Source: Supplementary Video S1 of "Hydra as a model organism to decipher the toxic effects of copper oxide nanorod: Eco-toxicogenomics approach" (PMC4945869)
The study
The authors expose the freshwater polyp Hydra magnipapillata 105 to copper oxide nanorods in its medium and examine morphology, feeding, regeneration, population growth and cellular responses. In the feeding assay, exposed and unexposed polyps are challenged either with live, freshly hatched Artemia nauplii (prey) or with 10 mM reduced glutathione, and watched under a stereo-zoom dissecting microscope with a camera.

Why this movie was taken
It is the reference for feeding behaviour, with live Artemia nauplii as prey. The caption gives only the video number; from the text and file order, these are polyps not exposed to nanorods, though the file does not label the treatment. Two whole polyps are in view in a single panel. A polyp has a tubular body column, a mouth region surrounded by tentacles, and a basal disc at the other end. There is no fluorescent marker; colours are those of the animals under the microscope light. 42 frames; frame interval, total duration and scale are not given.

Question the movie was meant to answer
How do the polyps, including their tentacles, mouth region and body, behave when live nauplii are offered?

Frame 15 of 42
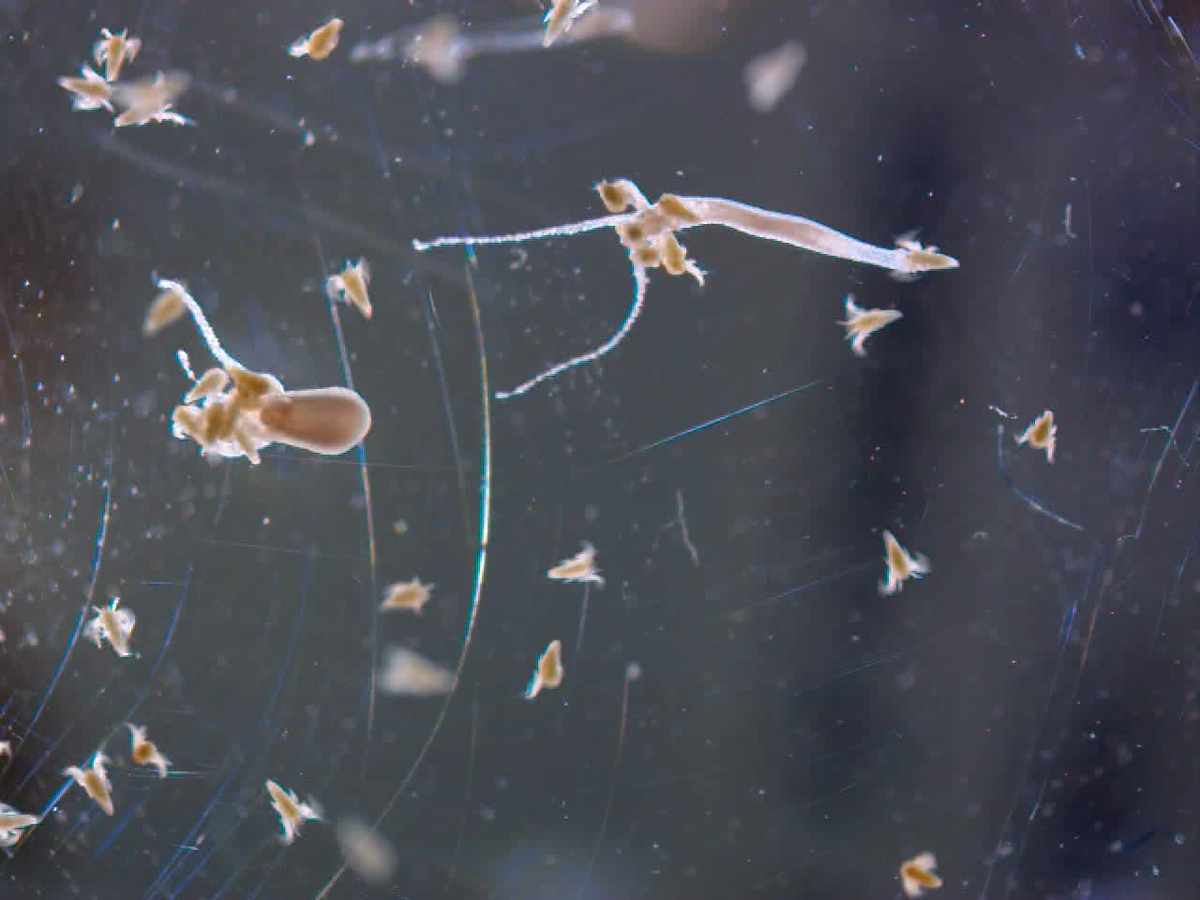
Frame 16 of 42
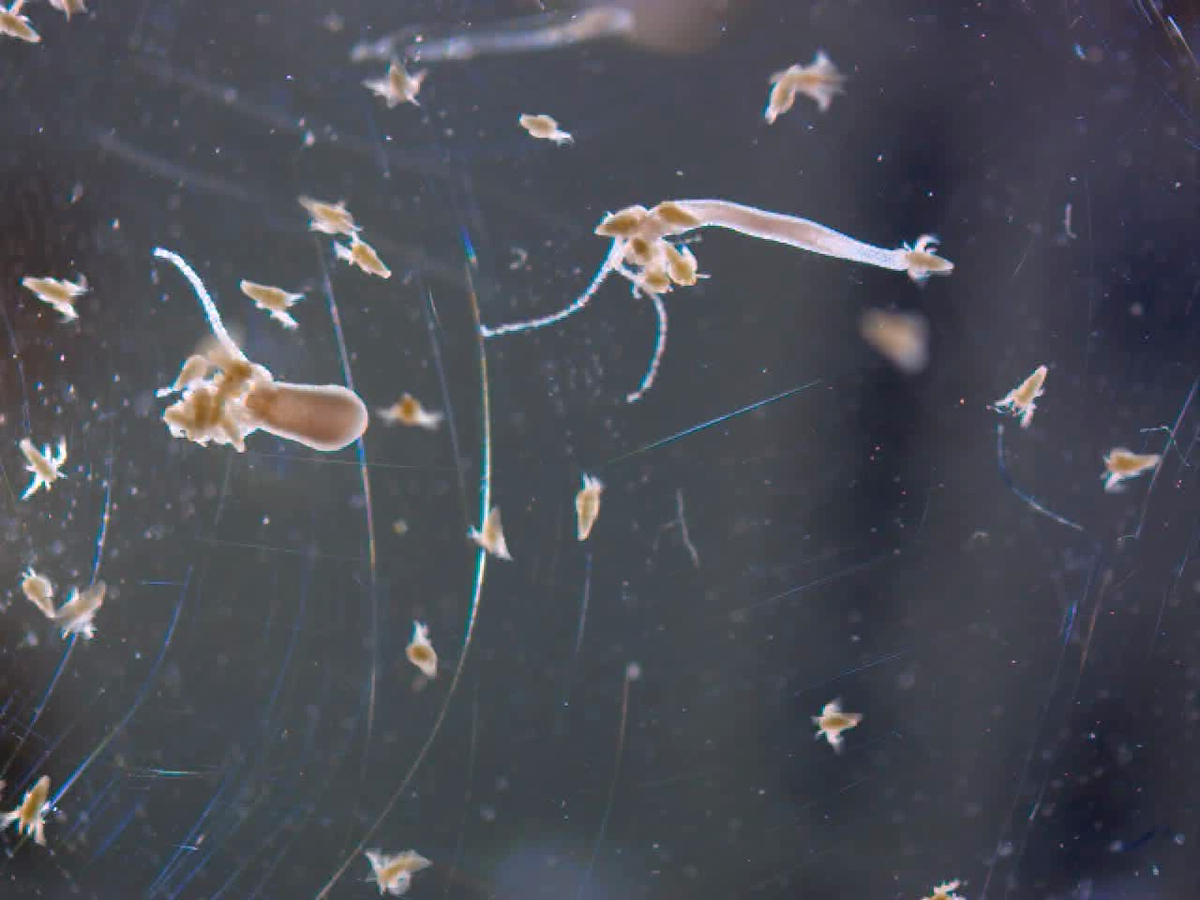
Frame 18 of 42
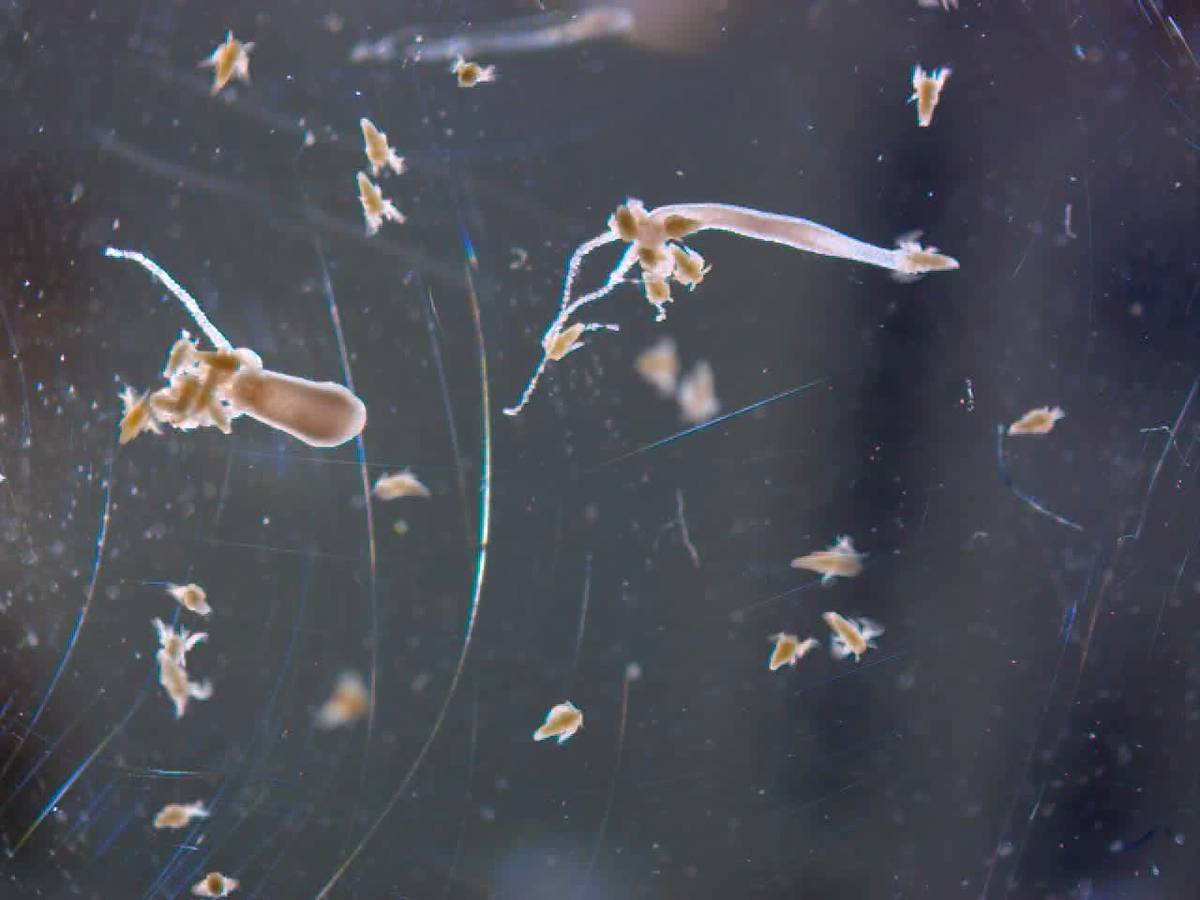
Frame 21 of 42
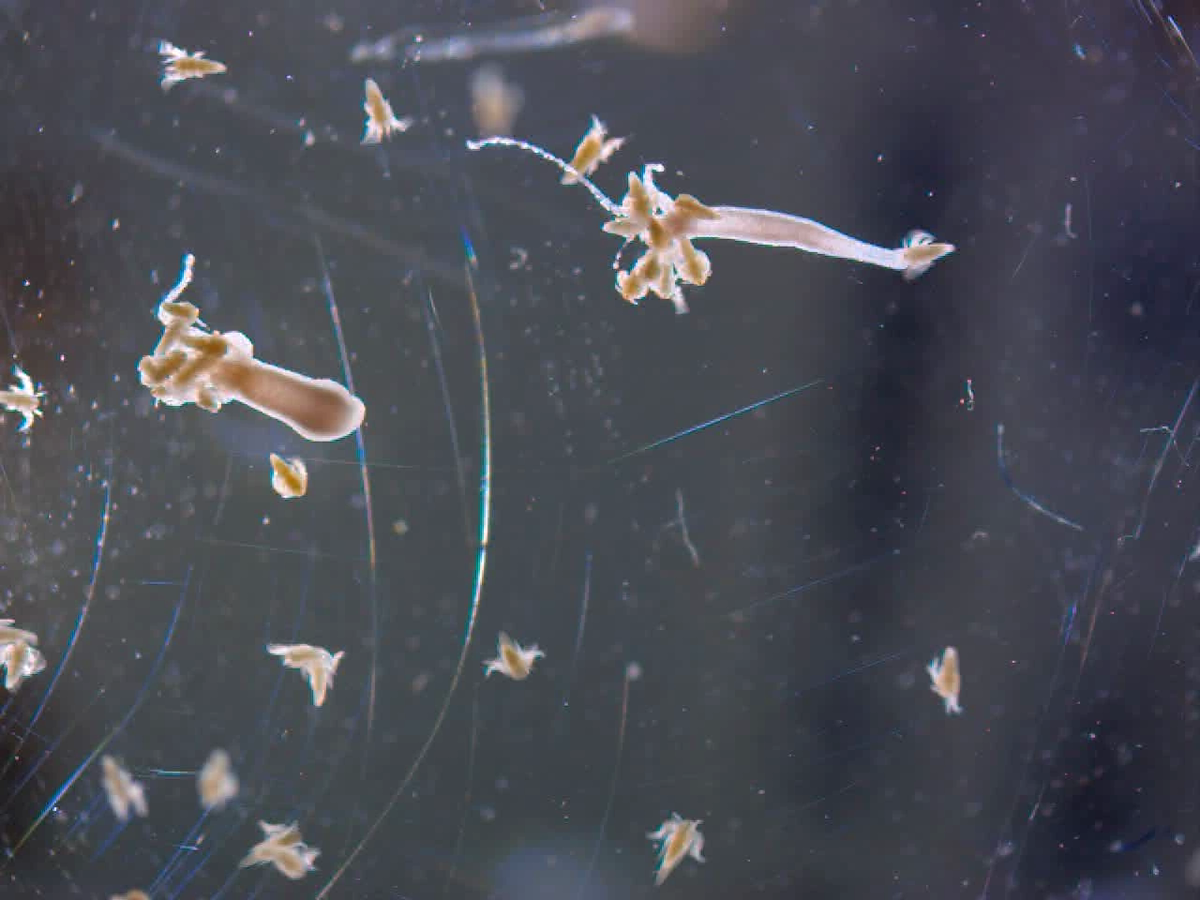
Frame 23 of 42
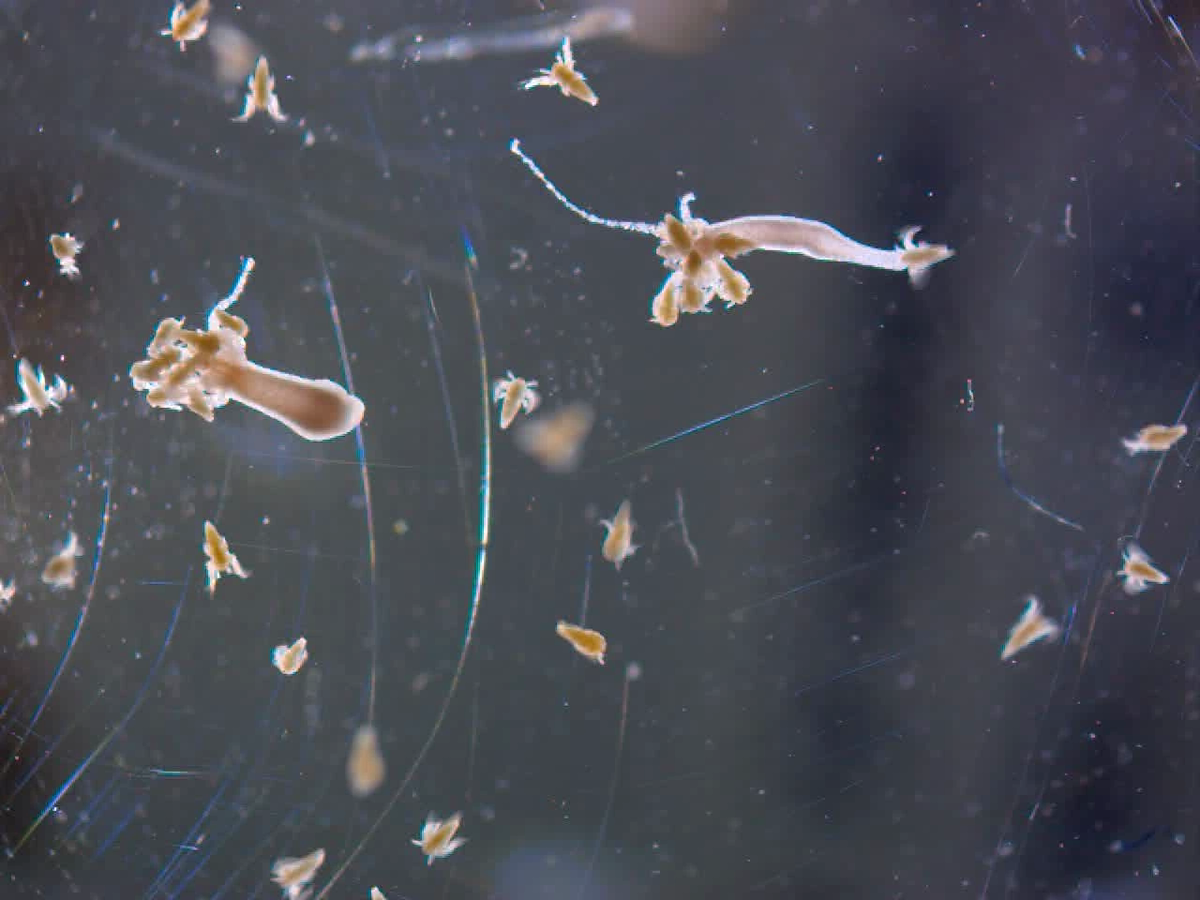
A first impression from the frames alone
A live nauplius is held head-first at the foot for about 25 frames, then leaves. Seen: the disc is bare at frame 14. From frame 15 to 40 one nauplius sits there with its limb-bearing front end on the disc and its tail pointing away. Its limbs are blurred or change posture in most frames, while nauplii held at the head look much less active. The disc does not move, and by frame 42 it is bare and rounded. A second nauplius overlaps the site at frame 38 and a blurred one lies beside it at 39, shortly before the loss. Established: basal disc cells secrete glue, and the densest mounted stinging cells are on the tentacles. Inference: the foot acts as a non-lethal, reversible sticky trap, and the front-first hold suggests that antennae or setae catch in mucus. Weak snaring by column nematocysts is the main alternative. The polyp neither bends toward this prey nor detaches.

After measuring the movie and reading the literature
Live brine shrimp stick to Hydra's foot
In two of four Hydra polyps offered live brine-shrimp larvae, one or more larvae became stuck to the foot and kept moving there, perhaps held by the glue that fastens the foot to surfaces, though no test of the cause was made.

What is not tested comes first: nothing in these movies can show whether glue or stinging capsules hold the larvae. What follows is a confirmed observation with an inferred cause.

Hydra catches prey with tentacles and fastens itself by a glue-secreting foot. In this movie one brine-shrimp larva ends up on the foot of the upper polyp. The foot is bare through frame 14, occupied in all 27 frames 15-41, and bare at 42. The larva swings by about 48 degrees around a nearly fixed point and its limb fans are blurred, so it is alive and tethered. The field is steady and no frames repeat; away from the polyps and their catch, no other place in the movie keeps a nauplius for six frames.

It recurs in the only other movie with prey, Video S3, from polyps kept 24 hours in copper oxide nanorods. One foot gains a nauplius at frame 8 and others at about 21 and 23; three are present at frame 66. That makes 2 of 4 prey-challenged feet, one per treatment, holding four nauplii in total. The authors say these treated polyps cannot catch prey and show damaged tentacle batteries. Holding at the foot while tentacle capture is poor favours the foot's adhesive, a documented reversible secretion.

Several results go against that reading or limit it. Two feet held nothing despite at least three contacts at one of them and one overlap at the other. The S3 tentacles do carry nauplii briefly, and about half of the battery complexes remain after this copper dose, so stinging cells of the lower column are not excluded. Foot prey were not livelier than head-held prey in one measure and were in another, so I do not claim it. Front-first holding was seen in two of four held nauplii and is not a rule. Both holding polyps lay near the pipette, which may have disturbed the foot (inference). 'Trap' implies a function nobody has shown.

The source text, supplement legends and Figures 2 and 3 do not mention prey on the foot. The nearest opened paper, PMC5080974, describes the foot's glue for attachment to surfaces; what is left as new is retention of live prey in these two polyps. I rate it a real, repeated but small and incidental finding, mainly a caution for feeding assays. Staining recovered nauplii for glue and discharged capsules would decide the cause.

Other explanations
1. Weak snaring by nematocysts of the lower column or disc rim, about 28%. For: column nematocytes exist (established knowledge); copper damage was scored only in tentacles and was partial. Against: prey stay active; it persists in the movie where tentacle capture is poor. Not excluded.
2. Caught on glue or debris on the dish beside the foot, about 10%. For: footprints are left on surfaces; no side view. Against: no debris visible before arrival.
3. Voluntary pressing or swimming against the foot, about 5%. Against: fixed pivot for 27 frames in S1 and up to 59 in S3.
4. Overlap in projection or repeated frames, about 2%. Against: checks.
Modifier (inference, untested): the pipette passed near both holding polyps (S1 frames 7-8; S3 12-13), which may have exposed fresh adhesive.

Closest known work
Nearest: PMC5080974 (opened in passages). Same strain; basal disc cells secrete proteinaceous glue for temporary attachment. Left as new: live prey retained by the foot.
PMC9589958 (opened in passages): glycan, fibrous footprint and reversible detachment from glass; no prey on the foot in passages read.
PMC8523708 (opened in passages): blocked nematocyst discharge with Artemia capture counts; tentacle contact only in passages read.
PMC4945869 (source, opened): tentacle capture only.
Nine searches found no direct report; only the openly licensed titles and abstracts are covered, so older natural-history accounts could contain it.

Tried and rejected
Chance lingering; frame repetition and drift; general front-first rule; release by a passing nauplius. Greater liveliness than head-held prey: one test against, one in favour, so not claimed. A clean separation of foot holding from tentacle capture in S3: weakened by tentacle contacts there. Holding time in seconds: frame interval unknown. The left S3 foot was cropped in 16 selected frames and seen in a wider crop, not scored in every frame.

